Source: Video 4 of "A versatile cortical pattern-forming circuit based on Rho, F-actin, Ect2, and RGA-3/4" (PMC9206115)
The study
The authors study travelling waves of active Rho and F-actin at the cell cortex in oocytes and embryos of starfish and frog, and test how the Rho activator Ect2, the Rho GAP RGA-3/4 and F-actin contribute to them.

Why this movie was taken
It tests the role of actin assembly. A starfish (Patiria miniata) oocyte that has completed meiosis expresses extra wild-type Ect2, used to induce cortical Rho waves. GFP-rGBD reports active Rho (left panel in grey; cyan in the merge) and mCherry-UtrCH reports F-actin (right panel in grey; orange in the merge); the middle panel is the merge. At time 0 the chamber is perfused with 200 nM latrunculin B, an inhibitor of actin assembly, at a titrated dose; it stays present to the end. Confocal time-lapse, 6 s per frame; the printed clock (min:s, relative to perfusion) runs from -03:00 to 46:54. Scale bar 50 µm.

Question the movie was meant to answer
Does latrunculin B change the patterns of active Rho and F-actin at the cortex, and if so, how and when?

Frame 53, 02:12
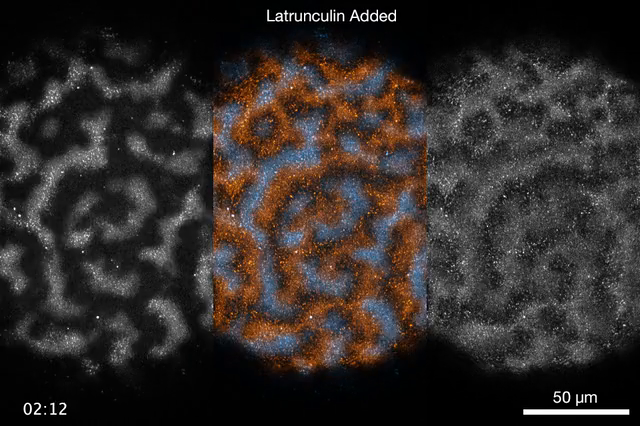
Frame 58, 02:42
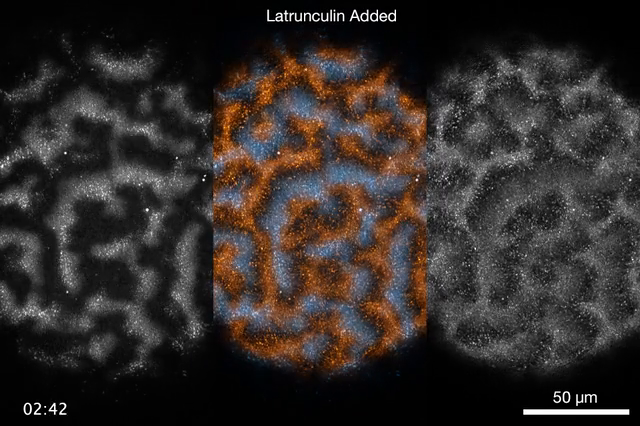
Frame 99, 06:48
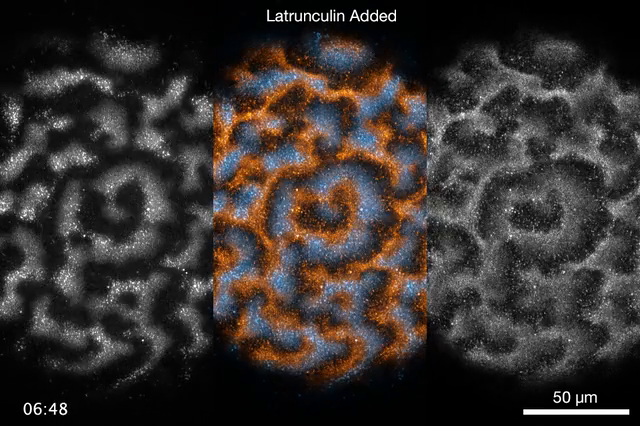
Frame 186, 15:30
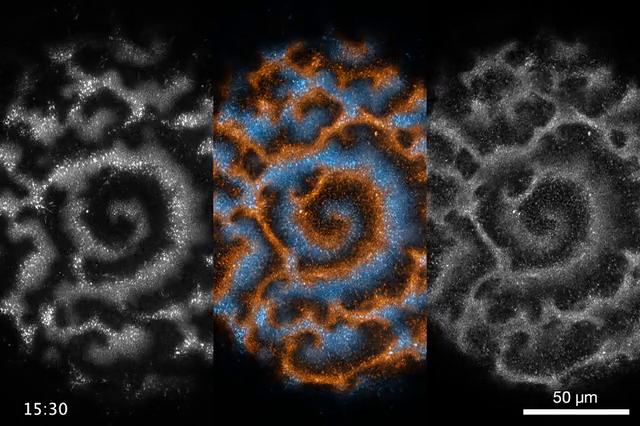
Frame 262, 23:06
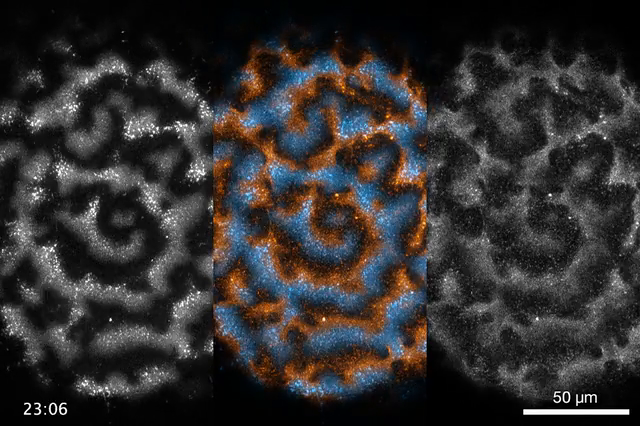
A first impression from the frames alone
F-actin takes two forms: a diffuse band behind each Rho wave and narrow, fibre-like ridges along domain borders. Seen: at 11:12-16:54 the F-actin inside the spiral is broad and granular. A branching set of thin, brighter lines runs beside the spiral, where its arm meets other fronts, in nearly the same place in successive sampled frames. Earlier notes saw Rho narrow to a line before F-actin marked it. Inference: wave collisions may build or sweep together a second, bundled actin population, so that repeated collisions write a border into the cortex. The ridges might then act as barriers that stabilise the domains. The sampled frames lie about one period apart, so they cannot by themselves separate a lasting ridge from one rebuilt each cycle.

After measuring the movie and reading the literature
Actin ridges are brief, rebuilt wave-collision seams
In one starfish egg cell treated with a low dose of an actin inhibitor, the bright thin actin lines between wave territories are not lasting structures: they form where two waves meet, fade to background within about half a minute, and often re-form nearby on the next wave.

Limits first: this is one treated cell over about four cycles. Turnover, myosin and a second latrunculin movie could not be tested, and tracking was not calibrated at pre-drug contrast.

The first reader saw broad F-actin bands behind Rho waves and thin ridges between wave domains. The lines are there, but they are not standing structures. Followed at every 6 s frame, a ridge pixel has a ridge nearby with probability 0.33 two frames later, background level at four and zero at seven; it returns to 0.47 at 15 frames, one wave period. Between cycles F-actin falls to the trough of ordinary crests, 29.2 against 29.0 grey levels. The sampled stills lay about one period apart, which made ridges look permanent, as the reader warned. Seam positions stay above chance for several cycles and reach it by eight. No excess F-actin is measurable between cycles, so a standing actin barrier is unlikely.

The link to collisions holds. With collisions defined from Rho alone, F-actin peaks at 135 in the strongest collisions against 101 in plane waves, and Rho at 157 against 110, with equal baseline and F-actin duration. The dependence is weaker in drug-free Video 3, clear in two of three conditions and nearly absent in the third; Video 11, analysed with mixed scenes, showed none. Most extra F-actin goes with extra Rho. At matched Rho 5-14% remains in the treated cell, and about zero in one drug-free condition. Nothing requires a second, bundled population, though none of this measures turnover.

Sweeping has mixed support. Puncta in both channels move toward the coming ridge and then away, and a static texture under the real waves gives 1.4-1.8% apparent strain against 28-33% in the actin channel. But the Rho channel gives only 15-18%, lower at collisions than in plane waves, and its puncta move out more than in. The motion therefore belongs to every wave, not to ridges. It was about 10% before drug and in drug-free Video 3 and rose to 36-43% late in treatment in the actin channel; the rise in the Rho channel was about twofold. This is a lead, not a result.

The source states that this dose narrows F-actin waves, and Fig. 2 C shows these borders and chevrons without comment in the passages read. Slow wave-domain boundaries are described in PMC8484676, and a model with colliding waves and contractile concentration in PMC9000090.

I conclude that the ridges in this cell are transient collision seams, sharpened by narrowed F-actin. A decisive next test is myosin inhibition with inert surface markers, before and after latrunculin, in several cells.

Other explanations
1. Lasting bundled border that blocks waves (first reader). FOR: seams recur within 4 px in 73% next cycle and stay above chance to about 6-7 cycles. AGAINST: ridge probability zero at 7 frames, trough same as elsewhere, positions at chance by 8 cycles. About 4%; a bundle too faint for the probe is not excluded.
2. Geometry alone (trailing edges closing, no extra F-actin). FOR: explains narrowing and chevrons; fits Video 3 at 22 ng/µl, where matching on Rho removes the excess. AGAINST: F-actin and Rho peaks are 34% and 43% higher at strong collisions. Contributes, not sufficient.
3. Distinct actin assembly or turnover at seams. FOR: 5-14% beyond matched Rho. AGAINST: graded with collision angle, same base and duration; noise in the matching can leave such an excess. Molecular turnover was not measured. About 15%.
4. Surface fold, focus or optical effect raising both colours. FOR: single plane, contracting surface. AGAINST: the two rises are about 4 frames apart, troughs unchanged. Not excluded as a contributor; about 10%.
5. Apparent flow from intensity waves or speckle turnover. AGAINST: static texture under the real waves gives 1.4-1.8%; motion reverses outward while waves travel inward. FOR: ordered appearance and loss of speckles was not simulated, the Rho channel gives about half the strain, and its displacement loop does not close. About 25%.

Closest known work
Nearest opened: PMC8484676 (passages): Rho wave domains in Ect2-loaded starfish oocytes, with boundaries that move slower than the waves. Same organism and domains; no F-actin seams, drug or mechanics in the passages read.
PMC9206115 (source, passages): latrunculin narrowing, line defects between wave trains; borders visible in Fig. 2 C, not measured.
PMC9000090 (passages): mechanochemical model in which Rho/actomyosin waves annihilate on meeting and contractile flow concentrates actomyosin into a barrier behind the front. Differs: model only, no latrunculin.
PMC5636809 (passages): starfish surface contraction wave driven by a myosin II band under Rho; one cell-scale wave, not 90 s Ect2 waves.
PMC12148041 (abstract only): actomyosin waves exert compressive forces in fly fat body cells.
Left as new: per-cycle rebuilding and amplitude of F-actin seams at collisions, in one treated cell; and, tentatively, larger cyclic motion under drug. Bement 2015 is known here only by citation.

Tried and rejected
Mean ridge maps: no standing network except a hint at the flank, explained by recurrence. Position memory: lost by 8 cycles. Video 11: scenes not separated by the cut detector; mixed result shows no collision rise and is not used as support. Flow scripts failed on edges and were rewritten; an imposed 0.5 px convergence was recovered as 0.38, so speeds are underestimated there. Ridge narrowing could mimic flow, so the test was repeated with finer texture, a sharper null and puncta; the actin channel held, the Rho channel was weaker. Photobleaching, myosin and crosslinker imaging cannot be done from this movie. No calls remained at the recheck to run the missing tests.

